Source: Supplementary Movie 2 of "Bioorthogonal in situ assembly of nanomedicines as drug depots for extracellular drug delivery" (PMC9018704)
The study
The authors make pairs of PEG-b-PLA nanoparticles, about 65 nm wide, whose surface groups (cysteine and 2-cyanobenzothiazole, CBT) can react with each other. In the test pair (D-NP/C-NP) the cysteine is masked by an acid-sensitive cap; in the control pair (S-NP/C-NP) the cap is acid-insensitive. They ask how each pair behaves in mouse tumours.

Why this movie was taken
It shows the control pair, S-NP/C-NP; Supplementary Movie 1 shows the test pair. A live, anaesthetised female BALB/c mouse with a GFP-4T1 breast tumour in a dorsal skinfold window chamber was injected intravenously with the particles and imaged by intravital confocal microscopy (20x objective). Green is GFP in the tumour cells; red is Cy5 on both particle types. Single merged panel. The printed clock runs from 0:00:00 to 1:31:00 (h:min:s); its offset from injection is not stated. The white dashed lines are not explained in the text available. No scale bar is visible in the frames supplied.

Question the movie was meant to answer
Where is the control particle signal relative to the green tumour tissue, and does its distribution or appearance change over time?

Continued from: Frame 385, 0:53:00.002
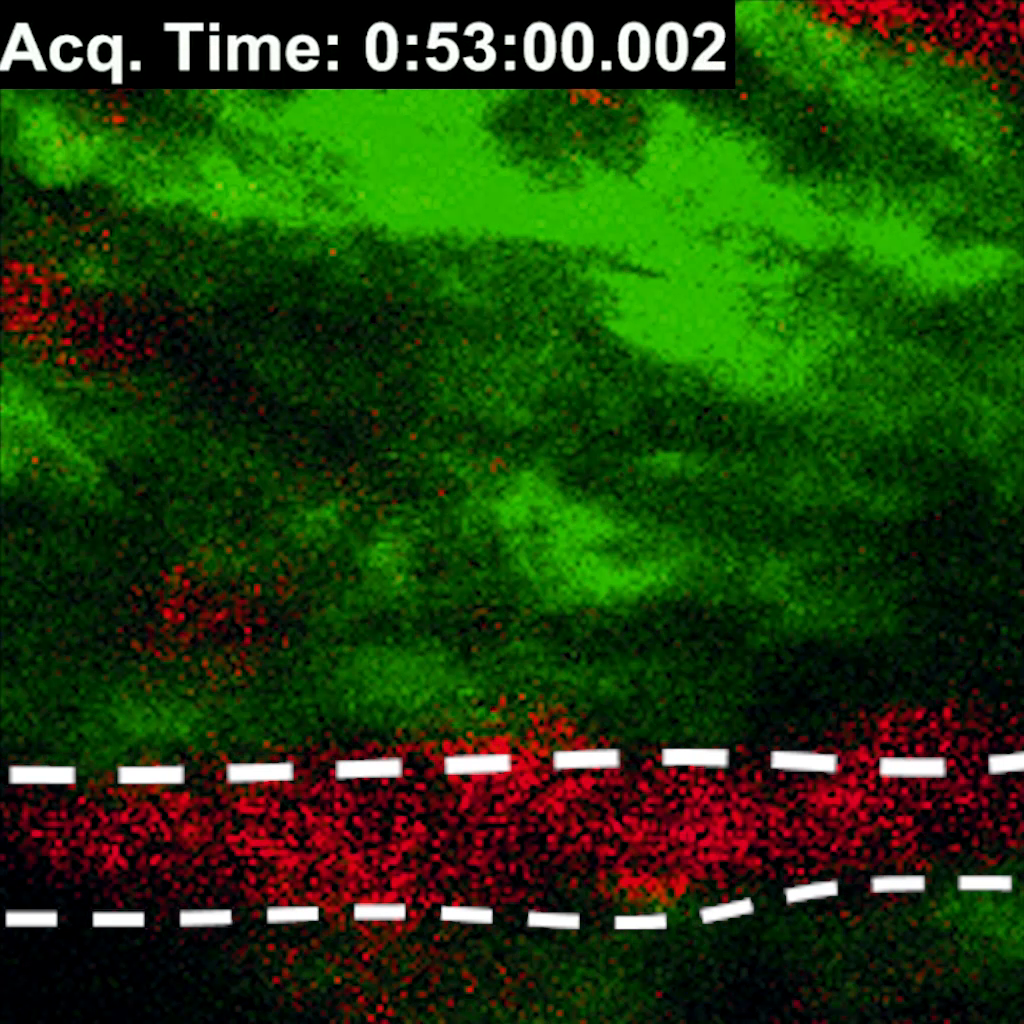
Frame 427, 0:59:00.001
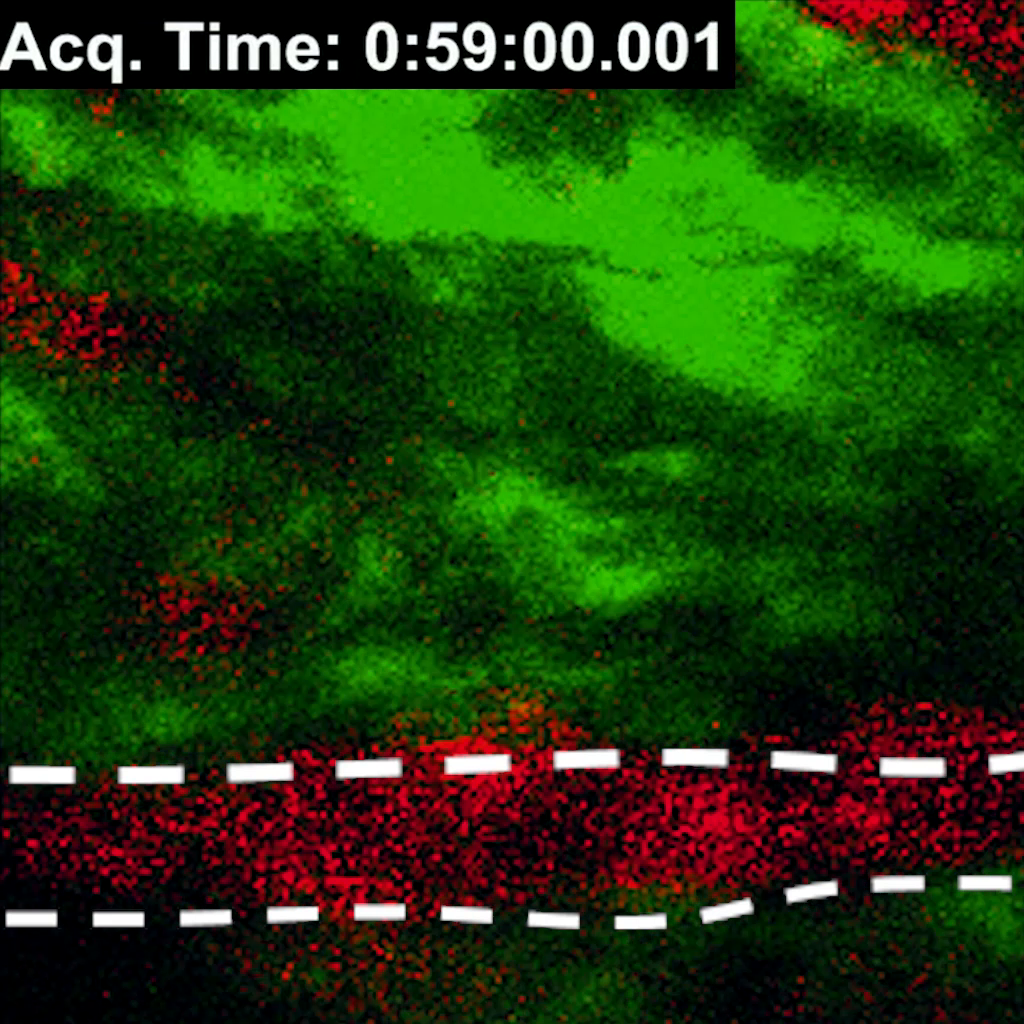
The vessel still holds most of the particles, although its Cy5 falls by about an eighth between 53 and 59 minutes. The clearest redistribution comes near 58 minutes, when Cy5 thickens past the middle of the tumour-side dashes and a Cy5-poor zone opens inside the channel beside it. By 59 minutes the outer tip of this bulge overlaps weak GFP. The neighbouring GFP cells move slightly, and mainly along the vessel, so they do not show that the wall was pushed outward. After about 20 minutes of recurring at this same stretch, the bulge could be a small outpouching or side branch coming into focus, or particles held at the wall or in perivascular cells; it sends no gradient deeper.

The Cy5-poor zone may be a stretch rich in red cells, which exclude plasma-borne particles, or a part out of focus.

The compact patch inside the opposite border, which might have been retained particles, has largely faded, so lasting retention there is not supported. The rounded patch in the GFP-poor pocket holds its strength and tightens slightly without spreading, so this interval does not decide between a small vessel and particles already trapped there.

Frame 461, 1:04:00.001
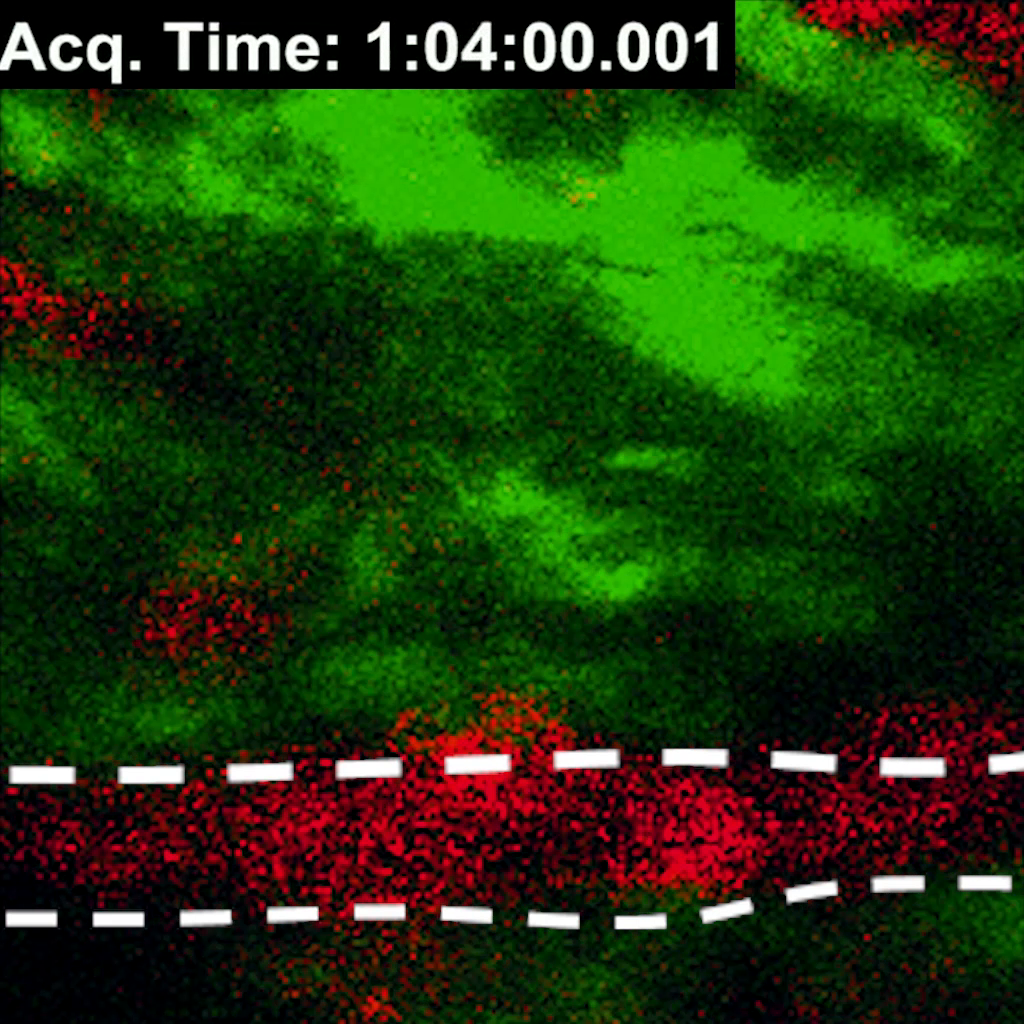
The vessel still holds most of the particles, but their Cy5 is becoming uneven in places that stay fixed. The bulge past the tumour-side dashes fills in by 61 minutes and becomes a sharper, two-lobed cap by 63, overlapping weak GFP. Its persistence at one site fits an outpouching or side branch, or particles held at the wall or in perivascular cells. No gradient extends deeper, so slow leakage here would have to be very local.

Inside the channel, the Cy5-poor zone persists while Cy5 beside it condenses into a brighter patch. A passing run of red cells should clear within seconds, so my earlier suggestion now looks unlikely; uneven focus, or slow, poorly mixed flow, fits better. Particle clumping cannot be judged from this patch, because focus alone could brighten it.

The rounded patch loosens at 61 minutes and tightens by 63 as nearby GFP cells shift. Specks across the outer border also gather into a small cluster, which could be slight leakage or a vessel edge entering focus.

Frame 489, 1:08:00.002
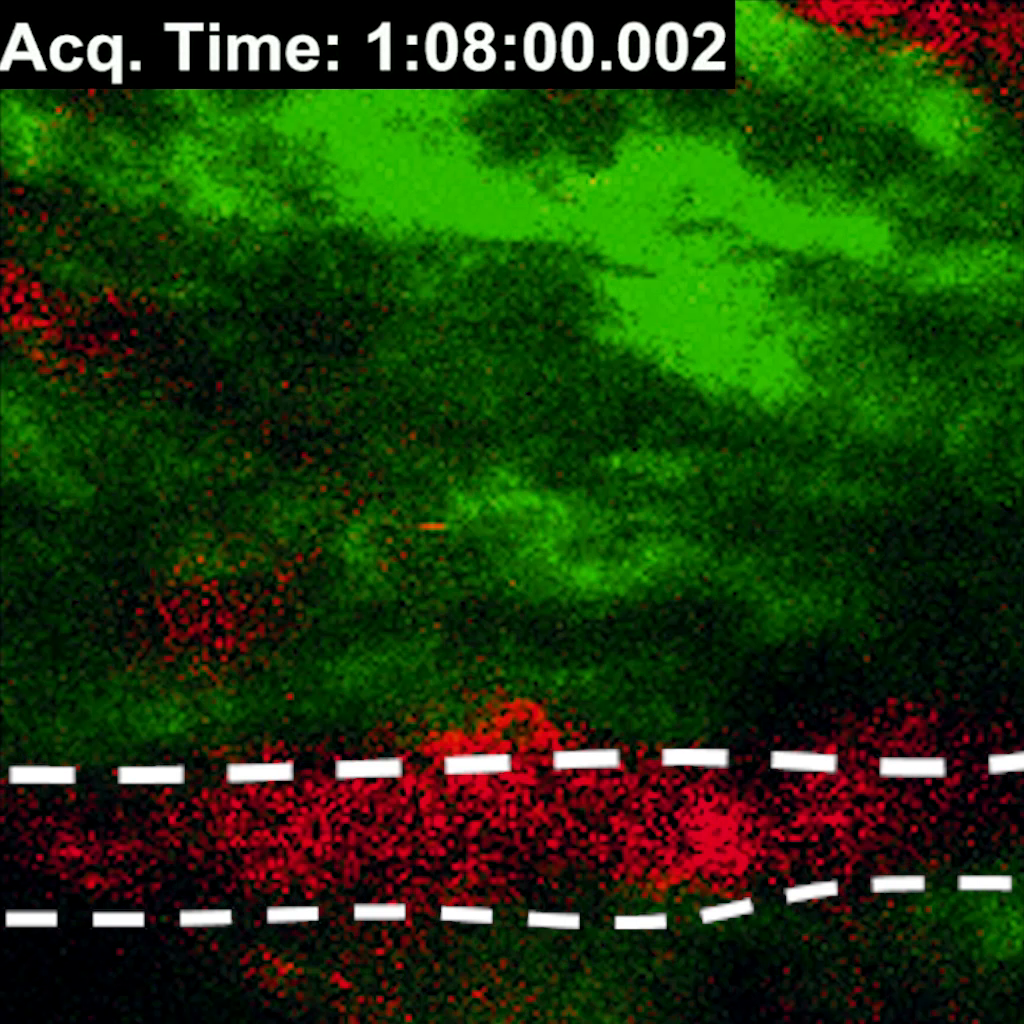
The vessel still holds most of the particles, but the bulge past the tumour-side dashes is changing form. Its two-lobed cap narrows to a single knob during the 66th minute, and by 68 Cy5 forms an arch around a dimmer core that overlaps weak GFP. A small vessel loop or side branch cut at an angle could look like this; so could a perivascular cell, such as a macrophage, holding particles around its nucleus. The knob reaches no deeper, so particles are not visibly spreading through the matrix from it.

Inside the channel, the Cy5-poor zone largely fills in from the 66th minute, which argues against a lasting blockage. The brighter patch nearby persists and becomes more compact, though focus could still explain this without clumping. The channel end beyond that patch meanwhile loses Cy5, both inside the dashes and in the fringe outside them, so the vessel is not simply filling as a whole.

GFP cells deeper in fade and blur by 68 minutes, so tissue movement continues. Across the outer border, Cy5 regroups into different small clusters at an undiminished overall level, so individual clusters are not fixed deposits but some signal there persists. The rounded patch persists without growing over this interval.

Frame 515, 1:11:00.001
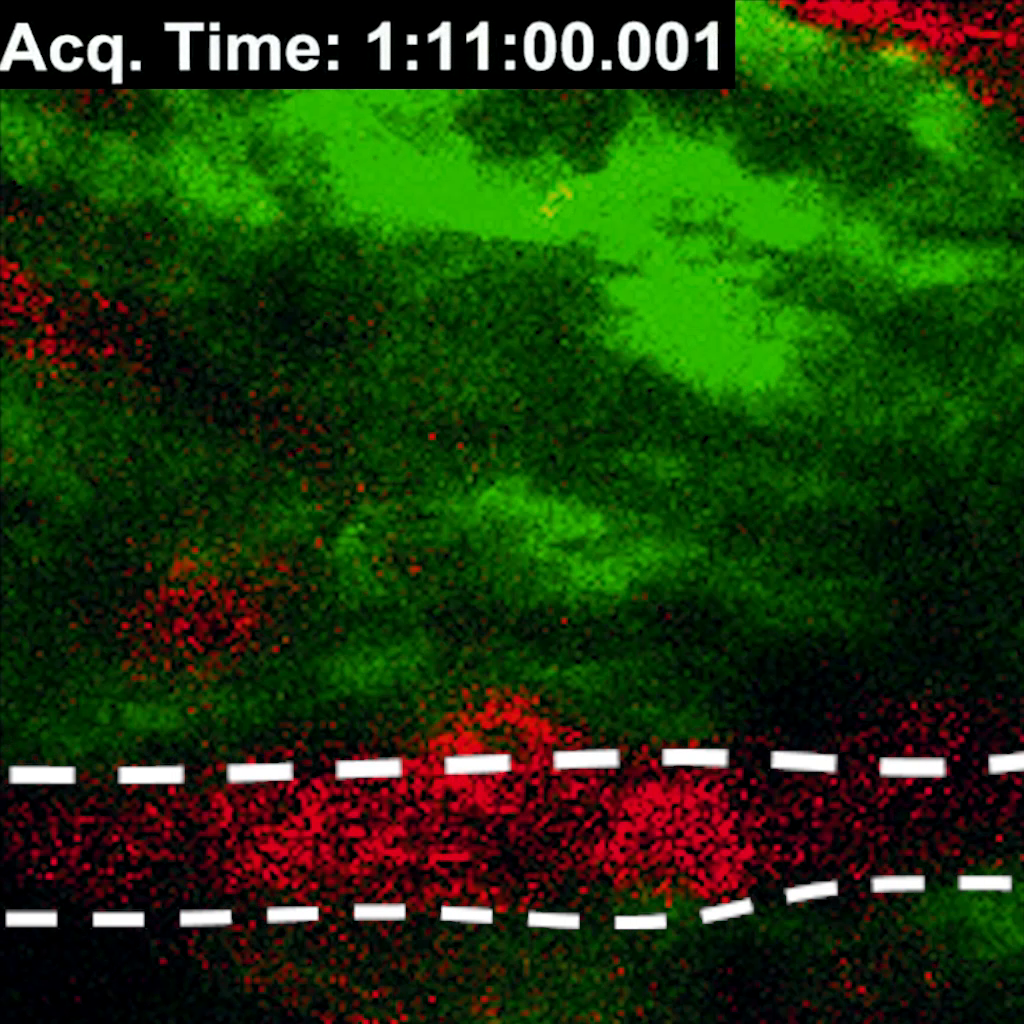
The vessel still holds most of the particles, but their Cy5 becomes less even in two steps. By 69 minutes the compact patch inside the channel broadens and turns grainier; by 71 it is larger and rounder, and the Cy5-poor zone has reopened beside it, toward the bulge. A tight clump of particles would not be expected to loosen like this, so a vessel segment moving through focus, or slow, poorly mixed flow, fits better. One end of the channel loses about a third of its Cy5, arguing against a general rise in blood particles.

The bulge past the tumour-side dashes widens but keeps its arch and dim core by 71 minutes, as a vessel loop or particle-holding perivascular cell would. No gradient reaches deeper.

Across the outer border, the Cy5 clusters break into scattered specks by 69 minutes as nearby GFP cells shift, so they were not lasting deposits. Small specks appear over the densest GFP region at 71 minutes; one view cannot show whether they are uptake. The rounded patch in the pocket, by contrast, gains about 30% in Cy5 and enlarges slightly, although the channel and bulge brighten no further. A local pool or phagocyte collecting particles would do this, as would that structure moving farther into focus.

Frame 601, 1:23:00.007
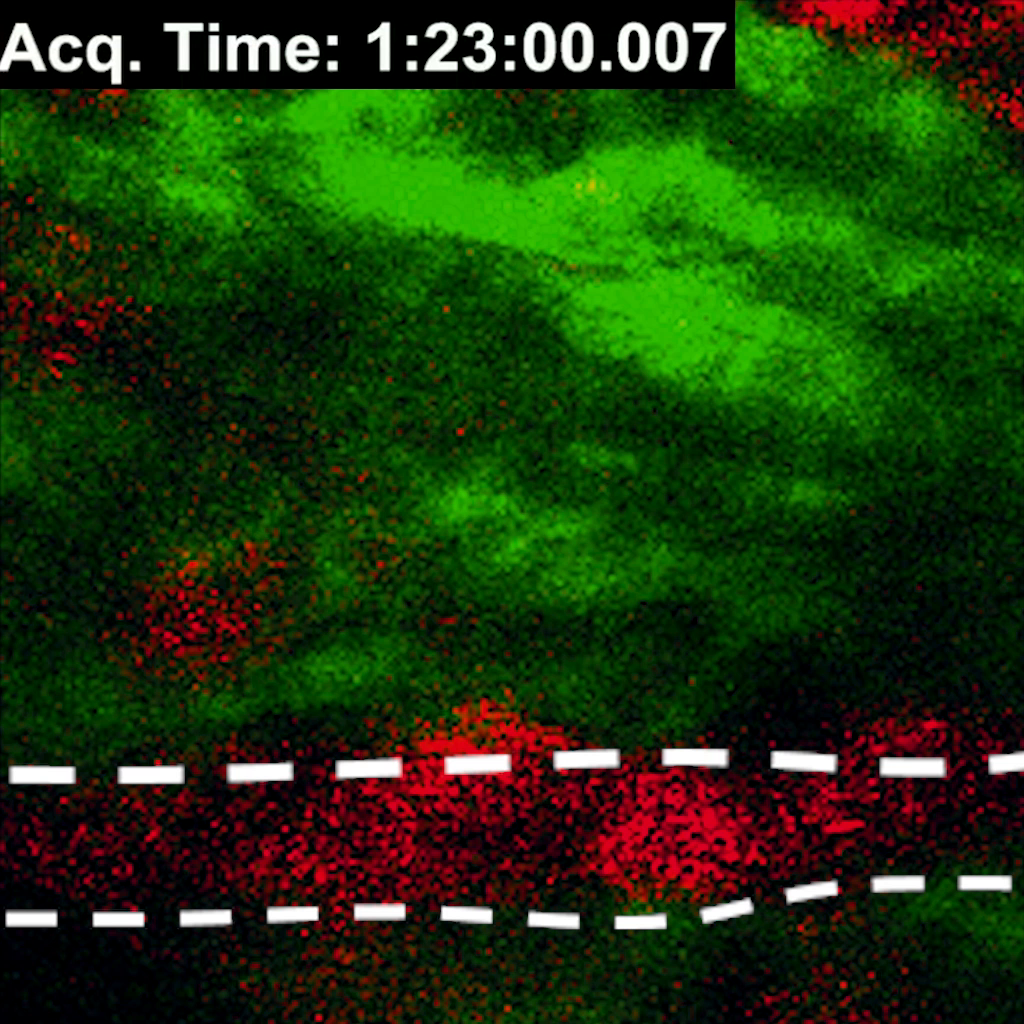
The vessel still holds most of the particles, but they are increasingly uneven along it. The bright patch inside the channel condenses again by 75 minutes and stays at that site, while Cy5 thins by about a quarter along the channel on the far side of the bulge, mainly after 75 minutes. Freely mixed blood should not keep one spot bright for so long, so this is probably a differently focused segment or a pocket of slow flow. Particles stuck to the wall or clumped remain possible. The opposite end gains Cy5 from about 79 minutes, so clearance from blood cannot explain the whole pattern. Some clearance is plausible, since PLGA-PEG particles fell with a half-life near 55 minutes in the vessels of another window-chamber tumour (PMC4711745).

The bulge keeps its dim core until about 81 minutes, then flattens slightly, but sends no gradient into the tumour. The rounded patch peaks around 81 to 82 minutes and then eases back, with little net change in size.

Specks recur near the same place in the densest GFP region through 83 minutes as those cells shift and stretch out. Trapped or engulfed particles would fit, as would autofluorescence.

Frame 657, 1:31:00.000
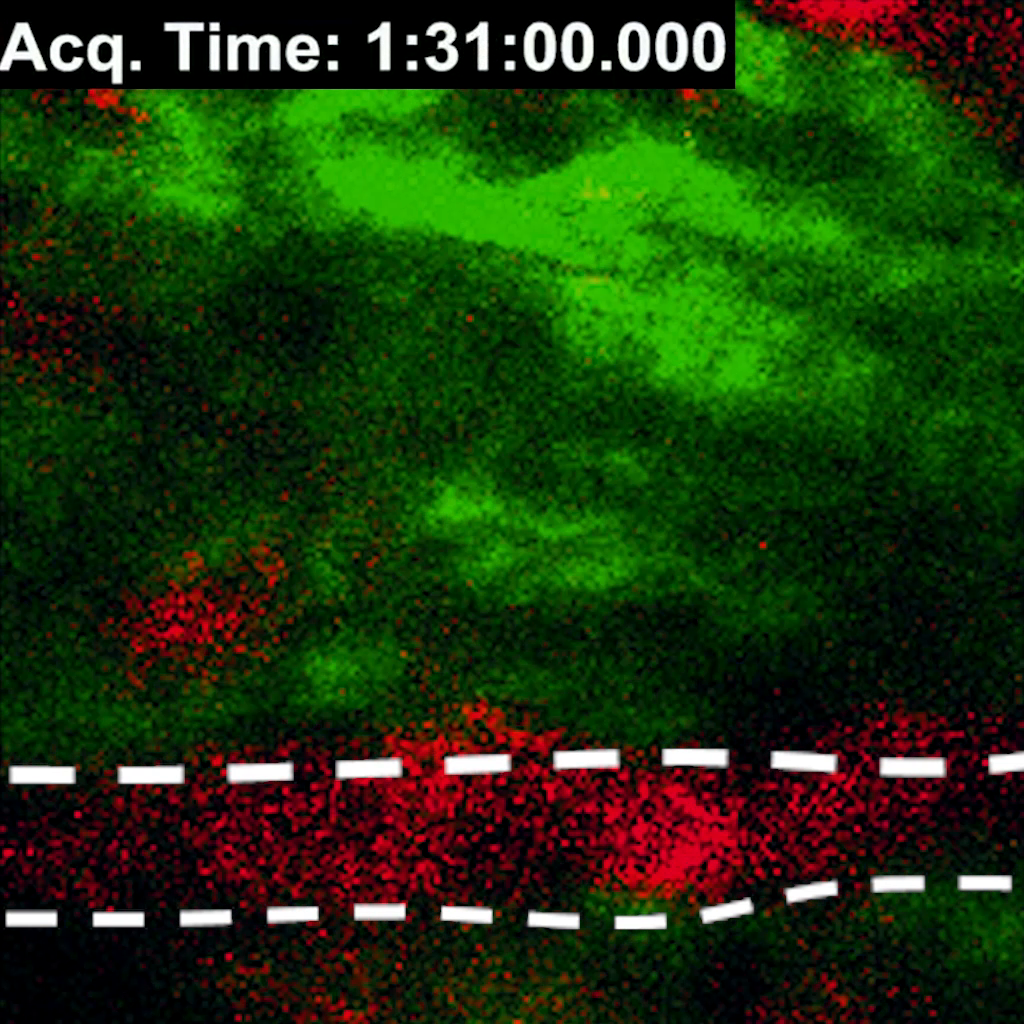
The vessel still holds most of the particles at the end of the recording, though less than before: the stretch beyond the bulge that thinned before 83 minutes regains only a little Cy5 by 90, and the channel as a whole stays level. Lasting partial clearance therefore remains possible. The deeper gap fades meanwhile, but its tissue has slid to the edge of the view, so it says little about blood particle level.

The bright patch inside the channel shrinks to a denser core by 91 minutes, as weak GFP appears beside it at the outer border. Tissue shifting into the optical section probably contributes, but after so long at one site, slow flow, wall-bound particles or clumping remain possible. The bulge thins by 87 minutes, then ends as a narrower knob, still without a gradient into the tumour.

The rounded patch in the pocket ends at its strongest, and outer-border Cy5 is also as high as it has been, while the vessel beside them is not brighter. Specks recur in the densest GFP region. Across 91 minutes, then, this control pair shows no front advancing into the GFP-rich tissue, but Cy5 does build up in the GFP-poor pocket and across the outer border. Slow local leakage or phagocyte uptake is plausible; structures drifting into focus cannot be excluded.

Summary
PEG-coated control particles circulate through a living 4T1 tumour; their acid-insensitive cap should prevent acid-triggered linking. At clock 0, Cy5 is weak and grainy in the dashed channel, probably a vessel, and in a deeper GFP-poor gap, with compact patches beside GFP-labelled cells. Channel Cy5 roughly doubles between 16 and 22 minutes, stays near that level to about 53, then falls by about a sixth by 91. It also becomes uneven: a bright patch strengthens at one site and the vessel's two ends thin.

Outside the dashes, Cy5 builds up locally. A GFP-poor pocket starts almost empty, gains signal from about 17 minutes and is strongest at 91, more than thirtyfold above its start. Specks across the outer border rise about twentyfold. A bulge on the tumour side grows until about 75 minutes, then shrinks. GFP-rich tumour gains almost none.

The GFP tissue slides along the vessel by about 15% of the field, loses about a third of its brightness and changes pattern, so the section through the tumour drifts. The pocket, bulge and channel patch stay in place while the GFP cells slide past.

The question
The movie answers this partly. Control particle signal lies mainly in the dashed channel and other GFP-poor spaces, with little in GFP-rich tissue throughout. Its distribution does change: the channel brightens by 22 minutes, then becomes uneven and partly dims, while the pocket, bulge and outer-border specks increase over tens of minutes. No broad front or gradient enters the tumour. In the test-pair movie, by contrast, Cy5 spreads over GFP-labelled tissue at one end of the vessel and discrete bright spots appear in and beyond the dashes. That is one field in each movie with unmatched display settings, so it is a qualitative difference only. Tissue drift, unknown time since injection and the lack of an independent vessel marker prevent separating slow leakage from changing focus. New views arrive only about every 1.7 minutes, so faster events are not resolved. Cy5 also cannot tell the two particles apart or prove they stay unlinked.

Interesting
The GFP-poor pocket gains a rounded Cy5 patch over 91 minutes. It could be a local leakage pool, phagocyte uptake or a vessel drifting into focus. I am confident of the net gain, not the cause. Its Cy5 about doubles after 47 minutes, when the GFP pattern is changing less and channel Cy5 is not rising, which favours real accumulation somewhat. In other tumours, PLGA-PEG particles move from vessels to perivascular host cells over 1 to 3 hours (PMC4711745). Z-stacks with a vessel dye and macrophage label would help decide.

The channel holds a bright patch at one site that strengthens from about 50 minutes and remains at 91, with intervening changes in shape. Slow flow, wall-bound particles, clumping or uneven focus could explain it; confidence in any one is low. Line scans of labelled red cells would measure flow, while photobleaching would show whether its particles exchange.

Cy5 extends beyond the dashes as a bulge on the tumour side and as scattered specks across the outer border. Locally weak vessel walls or perivascular cells could produce this; in 4T1 tumours PLGA particles form clusters just outside vessels (PMC10674452). The GFP cells move mainly along the vessel and little away from it, so lateral shift alone is a poor explanation, but a changing depth of section remains possible. Motion-corrected volumes with endothelial and pericyte markers would test it, alongside a large, poorly leaking dextran.

